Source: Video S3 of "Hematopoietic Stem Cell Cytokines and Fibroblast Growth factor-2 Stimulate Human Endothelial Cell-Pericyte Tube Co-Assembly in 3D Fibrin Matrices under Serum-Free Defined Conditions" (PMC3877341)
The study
The authors grow human umbilical vein endothelial cells together with human brain vascular pericytes in 3D fibrin gels, in serum-free medium of defined composition, and test how added growth factors, cytokines and matrix receptors affect the behaviour of the two cell types.

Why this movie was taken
It is part of the basic description of the co-culture. Endothelial cells carry membrane-targeted AcGFP (green); pericytes carry mCherry (red). Endothelial cells were treated overnight with VEGF and FGF-2, then mixed at random with pericytes in fibrin containing hematopoietic stem cell cytokines (for this assay the text lists SCF, IL-3, SDF-1α and Flt-3 ligand) and FGF-2. Single panel, time-lapse on an inverted fluorescence microscope, 24 to 72 h of culture, played at 11 frames/s. The related figure gives one image every 10 min; this is not stated for the movie itself. No clock or scale bar is visible in the supplied frames.

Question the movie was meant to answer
How do the shape, arrangement and movement of the green and red cells change over this period, and how are the two cell types placed relative to each other?

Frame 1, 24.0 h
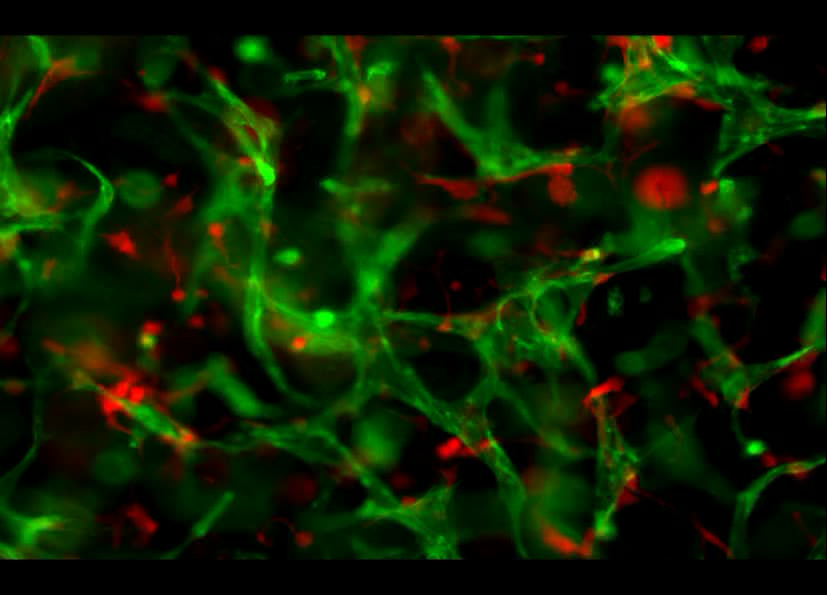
By 24 h the endothelial cells, mixed in at random, have already assembled into a branching network, while the pericytes are only partly associated with it. Membrane AcGFP outlines multicellular cords that meet at junctions, and the broader segments with brighter edges are probably tubes with early lumens, though a projected image cannot prove a hollow interior. Slender tapering ends look like sprouting tips, and a few rounded endothelial cells remain outside the network.

The mCherry-labelled pericytes are mixed in state. Some stretch along the endothelial cords or cluster against them, whereas others sit alone in the fibrin, compact or extending a thin process as if probing the matrix. Because out-of-focus cells overlap in this view, apparent contact may be cells at different depths.

In related cultures, endothelial cells bind the matrix through integrins, open lumens by fusing intracellular vacuoles and clear space with membrane-bound proteases. They also release several pericyte factors, among them PDGF-BB, which drives pericyte invasion, and HB-EGF, which acts more on their proliferation; pericytes then help build basement membrane and restrain tube width (PMC9441561). Here the hematopoietic cytokines and FGF-2, after VEGF/FGF-2 priming, supply the signals for assembly. The next 48 h will test whether the network keeps remodelling and whether the scattered pericytes move onto its outer surface.

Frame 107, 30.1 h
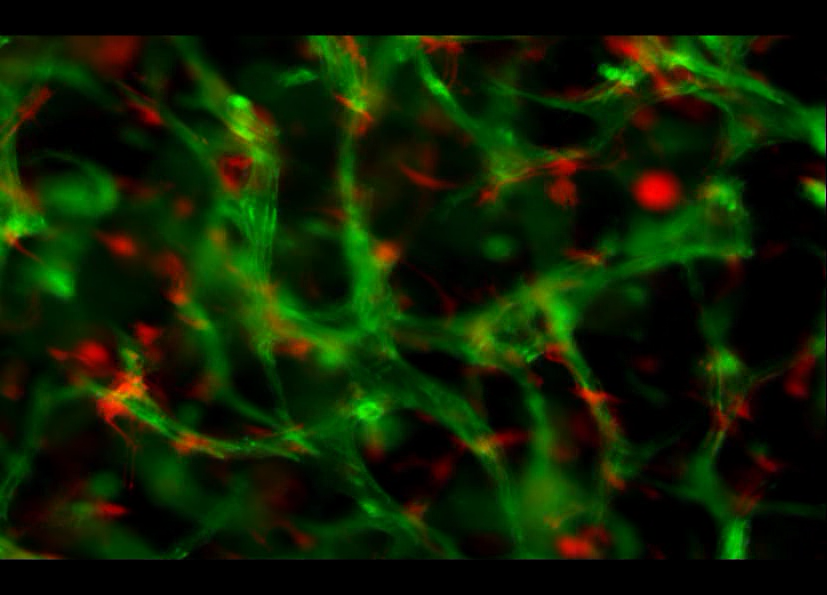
The endothelial network keeps remodelling, lengthening some branches while withdrawing others, as pericytes become more closely aligned with it. A sprout right of centre extends past its earlier blunt tip and broadens. Another branch now runs continuously into the pericyte-bearing cord below it, after a pericyte stretched along that path, so the two cell types may share a matrix track. The left descending cord widens above while its lower end thins, perhaps as cells pull into the trunk. The last frame blends two slightly shifted images, which blurs cord walls, so lumen expansion cannot be judged from it.

One pericyte gives a clear sequence: it stretches toward the central vertical cord by 25–26 h, then shortens into a compact body against it, while the endothelial side arm there disappears. That fits protrusion, adhesion and contraction, possibly guided by endothelial PDGF-BB, though the retracting arm could have towed it. Recruitment is not uniform: a pericyte process extends away from the lower-left cluster, and some cells remain isolated.

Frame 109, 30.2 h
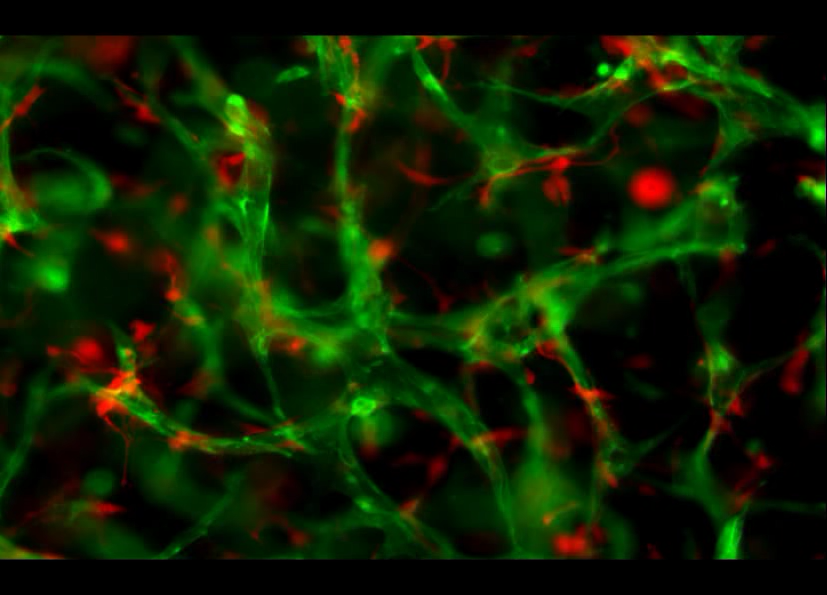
The co-culture barely changes over this few-minute interval: cords, junctions and pericytes keep their arrangement, as expected for cells that remodel over hours. The earlier frame blended two slightly shifted images and this one does not, so the newly visible processes shouldn't be read as new growth.

The clearer view does show how pericytes may span gaps. One at the upper-right junction has a long, thin process curving toward the neighbouring cord, and mCherry-labelled strands run between the broad right-hand sprout and the branch above it. These processes could be sensing matrix or following endothelial cues, but contact is unproven in projection. The sprout's blunt end carries small membrane projections, probably filopodia, and its AcGFP-bright margins flank a dimmer interior. That fits an early lumen, but a flattened endothelial sheet could look the same.

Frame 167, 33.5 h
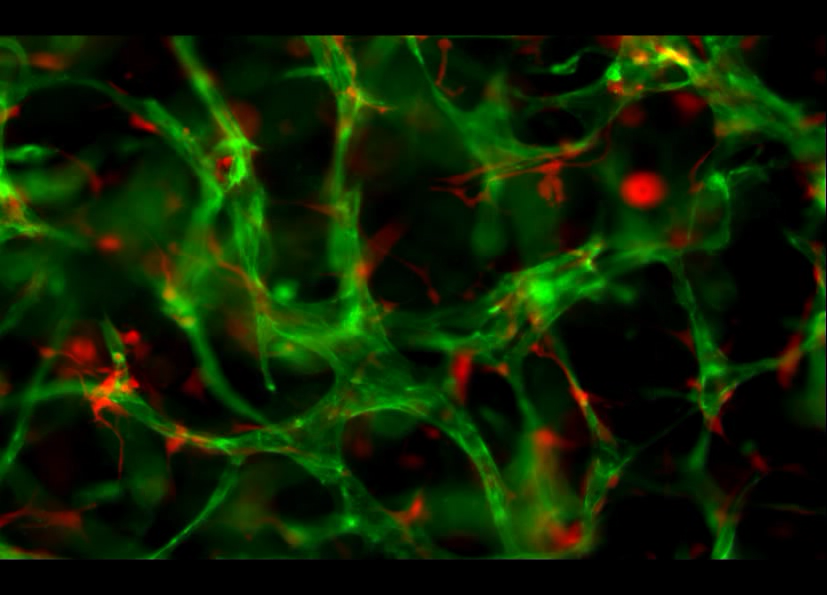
The endothelial cells are consolidating the central junction while thinning or dropping weaker links. A rounded AcGFP-bright cell on its lower edge flattens or merges into the wall by about 31 h. The cords then broaden into one sheet with a smooth arched margin, as expected if cells spread and share tension through their junctions. The ring-like opening in the branch to the right becomes crowded with strands, so it was more likely a gap between cells than a stable lumen.

The thin strand below the left descending cord lets go of the lower cord at around 32–33 h and shortens to a free tip, supporting the earlier idea of cells pulling into the trunk. The right sprout's far end fades to a thin outline, which weakens its lumen reading, though focus may contribute.

One pericyte shows adhesion is reversible: its long process reaching the central descending cord withdraws by 32.4 h, leaving a compact body against the neighbouring branch. Most other pericytes stay in place along the cords, while the lower-left cluster barely moves.

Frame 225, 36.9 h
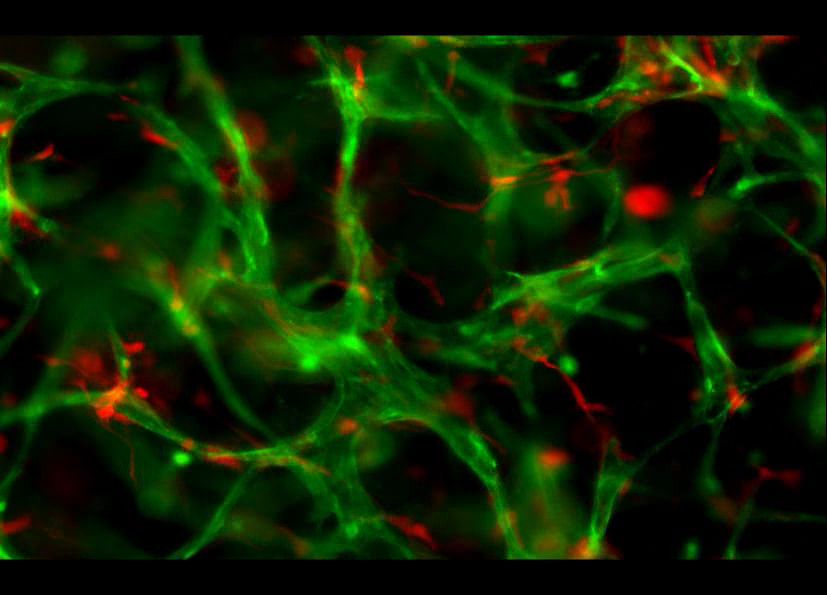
The endothelial cells keep pruning weak links and gathering into thicker cords. The free tip below the left descending cord does not simply retract: it grows back to the lower cord by about 34.1 h, lets go again by 34.3–34.6 h with a bright knob at its end, and is gone by about 36 h. Meanwhile, the cord broadens to a blunt lower end and AcGFP-rich membrane builds up in the central junction. This suggests a probing tip that fails to hold, followed by retraction into the trunk, probably by actomyosin pulling through cell-cell junctions. The right sprout's link up to the neighbouring cord breaks at around 35 h, while its descending branch persists and looks thicker.

The pericytes don't simply follow. Below the right sprout, the endothelial strand withdraws toward the lower cord, but its pericyte remains stretched across the gap, so it probably holds the fibrin or matrix left behind. On the central vertical cord, a pericyte loses its sideways process by about 35 h and lies along the cord. Lower down, another process reaches toward a rounded endothelial cell that elongates, forming an apparent bridge around a gap. Contact there remains unproven in projection.

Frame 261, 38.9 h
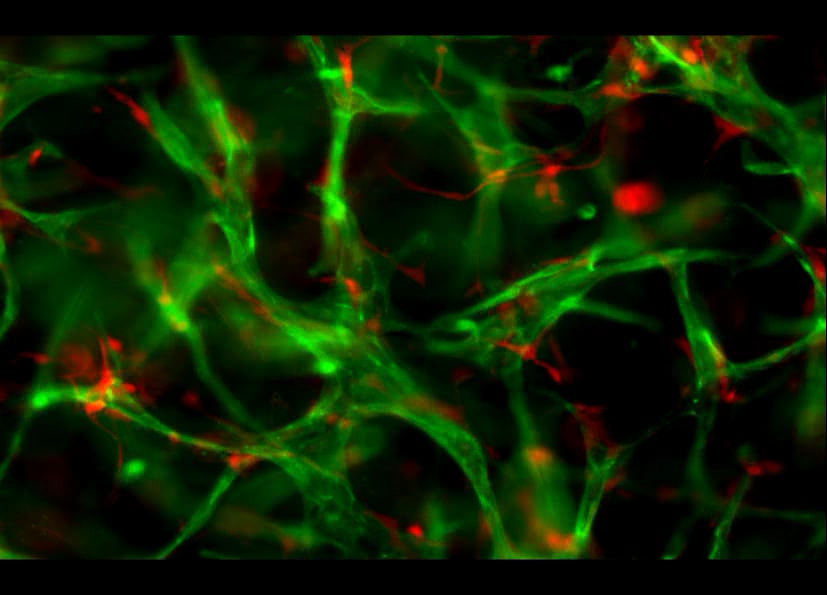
The endothelial cells are redistributing among links: some let go while others thicken. At the upper left, a cord loses its connection to the arching branch by about 38 h and shortens toward its neighbour. The pericyte at its freed end stretches along the vacated path, consistent with gripping leftover matrix or being drawn out as the cord pulls back. By contrast, the right descending branch gains a thicker side link, and the right sprout draws out into a smoother, tapered arch, probably under tension.

The apparent bridge below the central vertical cord fails. Its endothelial arm shortens from about 37.6 h and is nearly gone by 38.9 h; the pericyte process persists to 38.6 h, then withdraws. AcGFP-rich membrane meanwhile gathers higher on the cord, whose lower end frays into strands. The pericyte spanning the gap below the right sprout also shortens toward the sprout, so its hold was temporary. Another pericyte lies more clearly along the central trunk, though focus may contribute.

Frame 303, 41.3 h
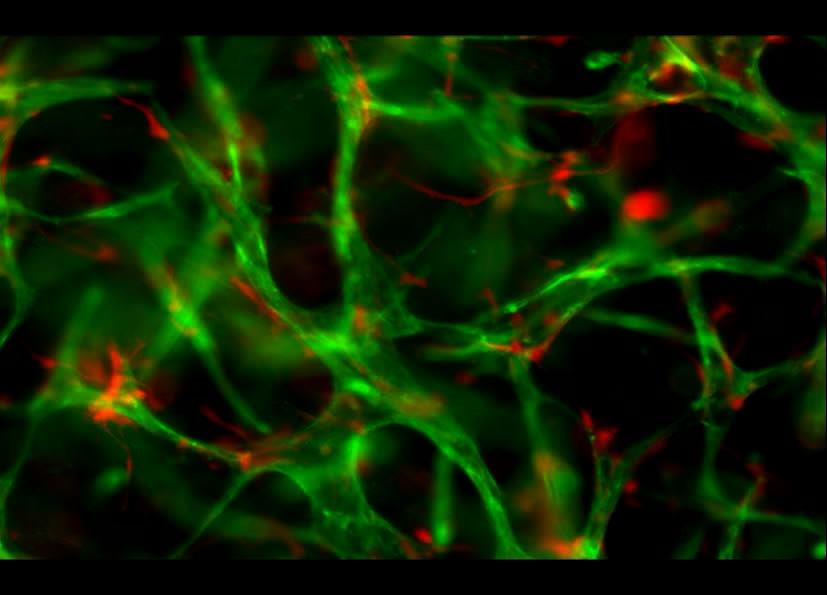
The endothelial cells now rebuild connections as well as pruning them. The frayed foot of the central vertical cord does not retract: from about 40 h its membrane spreads into a thin sheet, and by 41.3 h it appears continuous with the trunk and the near end of the right sprout. The fraying was therefore probably active spreading over matrix rather than detachment. At the left edge, a short sprout advances steadily toward the neighbouring cord and ends in a flared, forked tip, as expected of a protruding tip cell, though it has not clearly connected. The two upper-left cords merge into a smoother arch, consistent with shared tension.

The pericyte at the freed upper-left end stays attached to its cord, its compact body trailing a long process into the vacated gap. The one below the right sprout has drawn in its process and lies along the sprout's lower margin. Above that sprout, a small, ring-like AcGFP body drifts against a pericyte's process by about 40.1 h and stays there, still rounded. It could be a detached endothelial cell or a fragment, and either partner may have moved, so it is not evidence of recruitment.

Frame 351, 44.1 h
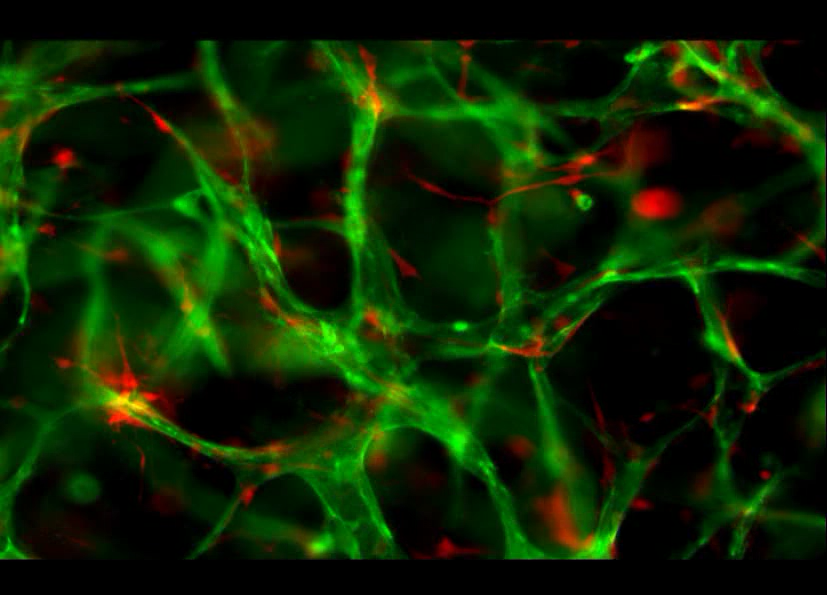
The endothelial cells build a second vertical cord and close a gap while other links let go. Between the upper sheet and the near end of the right sprout, only a dim, unfocused column and a fine pericyte process are visible at 41.3 h. AcGFP-bright membrane with small projections appears there from about 42.7 h, and by 44.1 h it is a continuous strand, with mCherry alongside. A fine side link also runs from the first central vertical cord to the left trunk beside mCherry-labelled processes, clearest by 44.1 h, and encloses a rounded gap. Another strand joins the lower-right cord to the right descending branch along a pericyte-marked path. Pericytes may condition these tracks or simply share them.

The left-edge sprout reaches the left trunk by about 42.7 h through a fine strand. Its cell body then gathers into a wedge beside the trunk while the stalk behind thins, so the tip probably adhered and pulled the cell forward, though fusion is not proven in projection. The cord below it shortens steadily from about 41.5 h until 43.0 h, then stalls with a blunt end, and a stub under the central trunk is gone by 44.1 h. The steady pace fits active retraction after failed anchorage better than elastic recoil. One pericyte shifts to lie closely along the left trunk.

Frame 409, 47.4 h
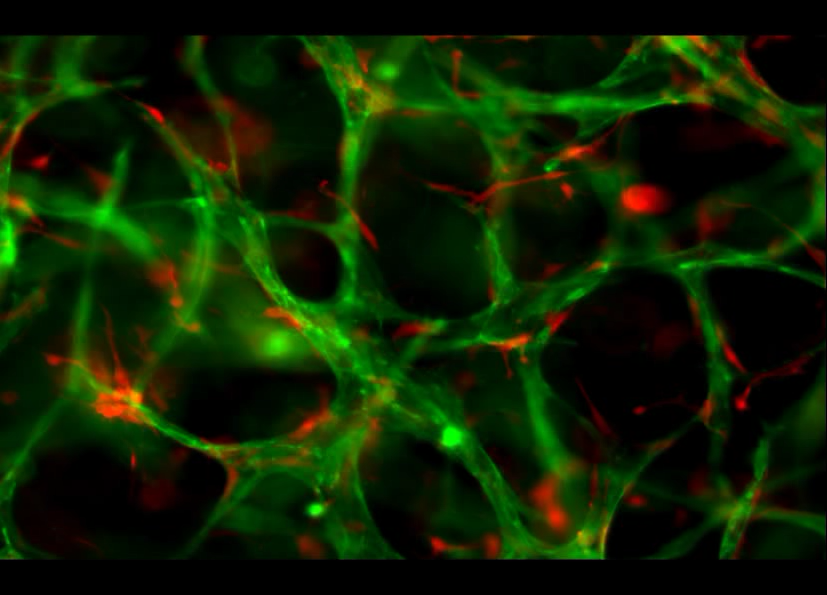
The endothelial cells retract from weak links faster than the pericytes beside them do. Left of the main trunk, an oblique cord loses its slender lower end by about 45.2 h, then draws back to a blunt, AcGFP-bright end by 46.9 h. An mCherry-labelled pericyte strand stays along the vacated path. Similarly, the thickened side link on the right descending branch loses its endothelial signal late in the interval, but a pericyte process persists there. Earlier notes showed such holds can be temporary; pericytes probably grip fibrin or deposited matrix independently of endothelial tension.

The left-edge sprout's wedge-shaped cell meanwhile compacts into the trunk margin, supporting the earlier adhesion-and-pull reading. Recruitment continues too: a pericyte detached beside the central vertical cord moves up and lies along it by 47.4 h, possibly drawn by endothelial PDGF-BB.

In the lower trunk, an endothelial cell rounds into a compact AcGFP-bright body by about 45.8 h and stays unsplit, so division, death and loss of adhesion all remain possible.

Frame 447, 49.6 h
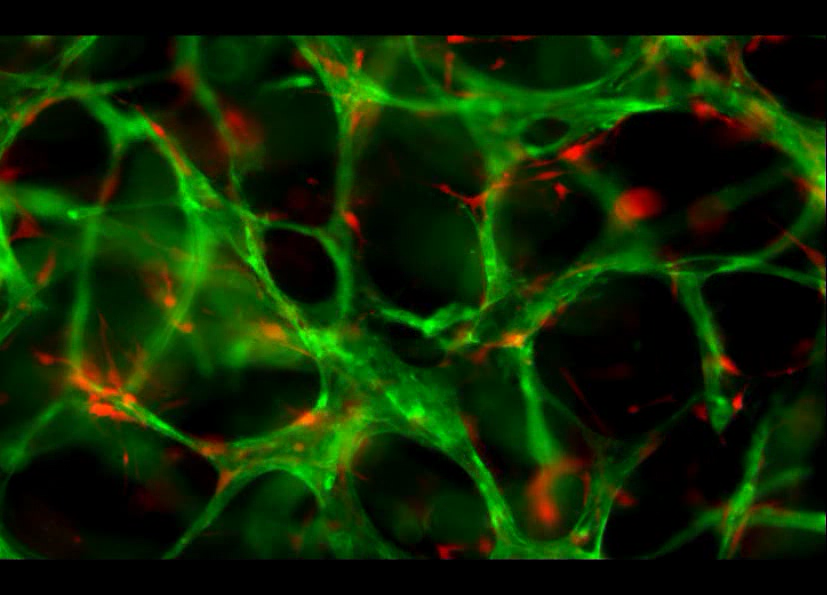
The endothelial cells close one gap while losing other links. At the upper left, a free sprout elongates and curves up toward the pericyte-tipped cord from 47.8 h. By about 49.3 h, it meets that cord and the arching branch at a new three-way junction, with mCherry along its trailing stalk. The connection lost at 38 h is thus restored where a pericyte had kept its hold, consistent with a retained matrix track, though fusion is unproven in projection.

The sheet at the foot of the first central vertical cord has narrowed by 48.5 h to an arch running across to the foot of the second. An oblique strand tethering this arch to the trunk lets go at about 49.0 h and recoils to a blunt tip, merging into the arch by 49.6 h. The arch stays unbroken and becomes thick and AcGFP-bright, as expected if it takes in the released cell. The first cord's upper half meanwhile dims by about half while the second cord brightens, so endothelium may be shifting between these parallel routes. The right descending branch also sheds its lower attachment and ends bluntly, with pericytes beside it.

The rounded endothelial cell keeps its compact shape until about 48.6 h, then spreads back into the trunk by 48.9 h. That makes death less likely, while division remains unresolved. The pericyte along the first central vertical cord shortens against it, consistent with continued adhesion.

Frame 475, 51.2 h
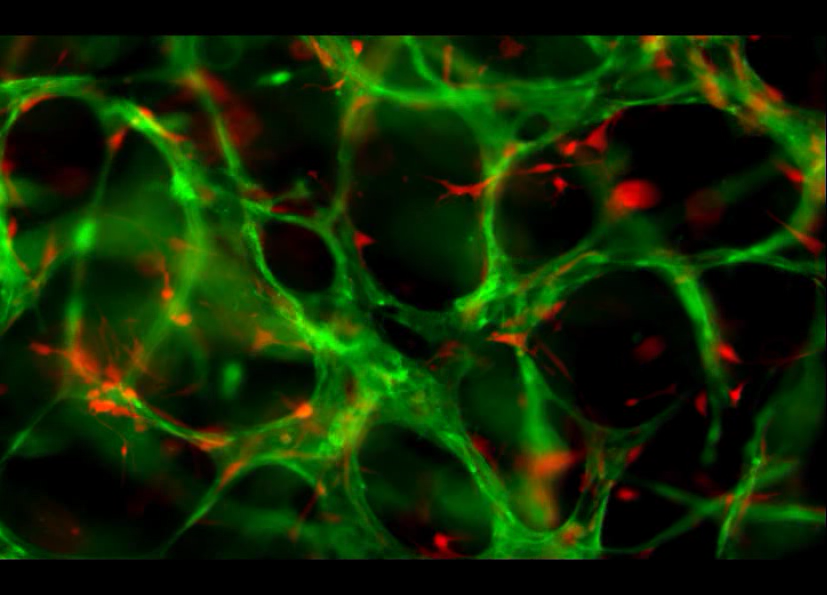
The endothelial cells exchange the thick arch between the trunk and the foot of the second vertical cord for a thin sheet, without fully opening the gap. The bright strand pulls apart at about 50.0–50.4 h: one part rounds into a knob beside that foot, the other thins toward the trunk. Dim membrane already bridges the break and then spreads, and by 51.2 h it has a smooth concave edge and the knob has merged into the foot. That fits one cell retracting from an overlapping neighbour that keeps the path covered, with tension borne along the edge.

The first central vertical cord keeps fading: its upper half holds about a third of its 47 h AcGFP signal, while the second cord nearby is brighter than before, so general defocus is unlikely. The right descending branch changes from a blunt end to a slender tip extending past its flanking pericytes, which hardly move. Elsewhere links still retract: a bright-ended strand left of the trunk draws steadily toward it and is gone by about 50.9 h. At the upper-left junction, endothelial membrane gathers into the arch while the stalk thins, probably another adhesion-and-pull step. A pericyte remains there, compact against the stalk.

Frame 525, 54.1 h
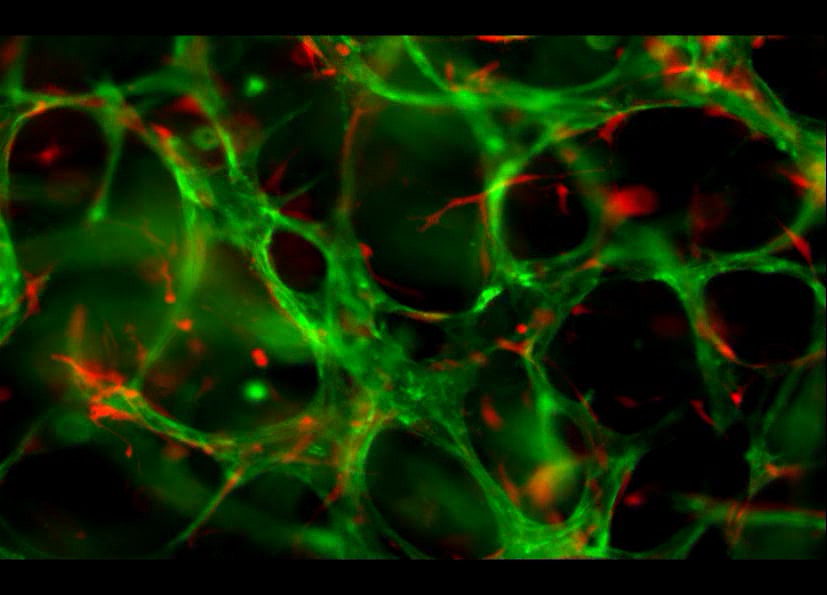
The endothelial cells turn the re-spread link between the trunk and the second vertical cord's foot into a fine strand. The sheet frays at 51.7 h, draws into a smooth arch by 52.2–52.7 h, then thins. By 54.1 h AcGFP gathers into a bright knot beside the foot while mCherry marks the narrowed middle. Contractile tension probably condenses the sheet faster than it spreads. The pericyte beside the trunk also extends a thin process along this edge.

The first central vertical cord has now lost nearly all endothelial signal in its upper half, yet an mCherry-labelled strand still marks that path, another sign that pericytes hold independently of the endothelial cells.

At the right descending branch, a side link encloses a rounded gap from about 52.7 h. A pericyte there elongates and trails a process along its lower margin, perhaps following or bracing it. The branch's slender tip, by contrast, shortens. At the upper left, a long endothelial strand loses its lower attachment late, by about 53.8–54.1 h, and recoils to a blunt tip.

Across the second vertical cord, another pericyte lengthens a branched process into the open fibrin, so association with endothelium does not stop matrix probing.

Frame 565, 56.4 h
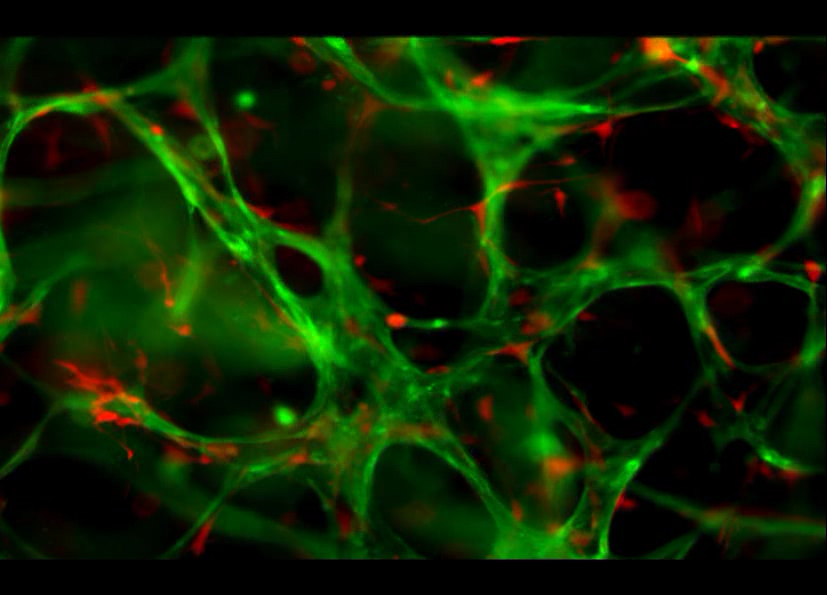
The endothelial cells keep drawing failed branches into the trunk while a new bridge forms on the right. At the upper left, the recoiled strand shortens to a bright, compact mass by 55.2 h and is absorbed into the arch by about 56 h, while a faint pericyte strand stays on its vacated path. A softly focused side cord thins where it leaves the trunk, separates from the lower-left pericyte cluster around 55.2–55.6 h, and shortens to a spindle. Those pericytes barely move. In the upper trunk, the broad sheet narrows into distinct cords, consistent with contractile condensation.

A fine strand now appears to run from the lower-right cord to the right descending branch, restoring a link there, though fusion is unproven in projection.

Where the re-spread sheet became a strand, the link straightens beside a newly compact pericyte, which could anchor it or merely lie there. The branched pericyte across the second vertical cord thins its process to a filament as its body gathers on the cord, so its excursion into the fibrin is probably ending.

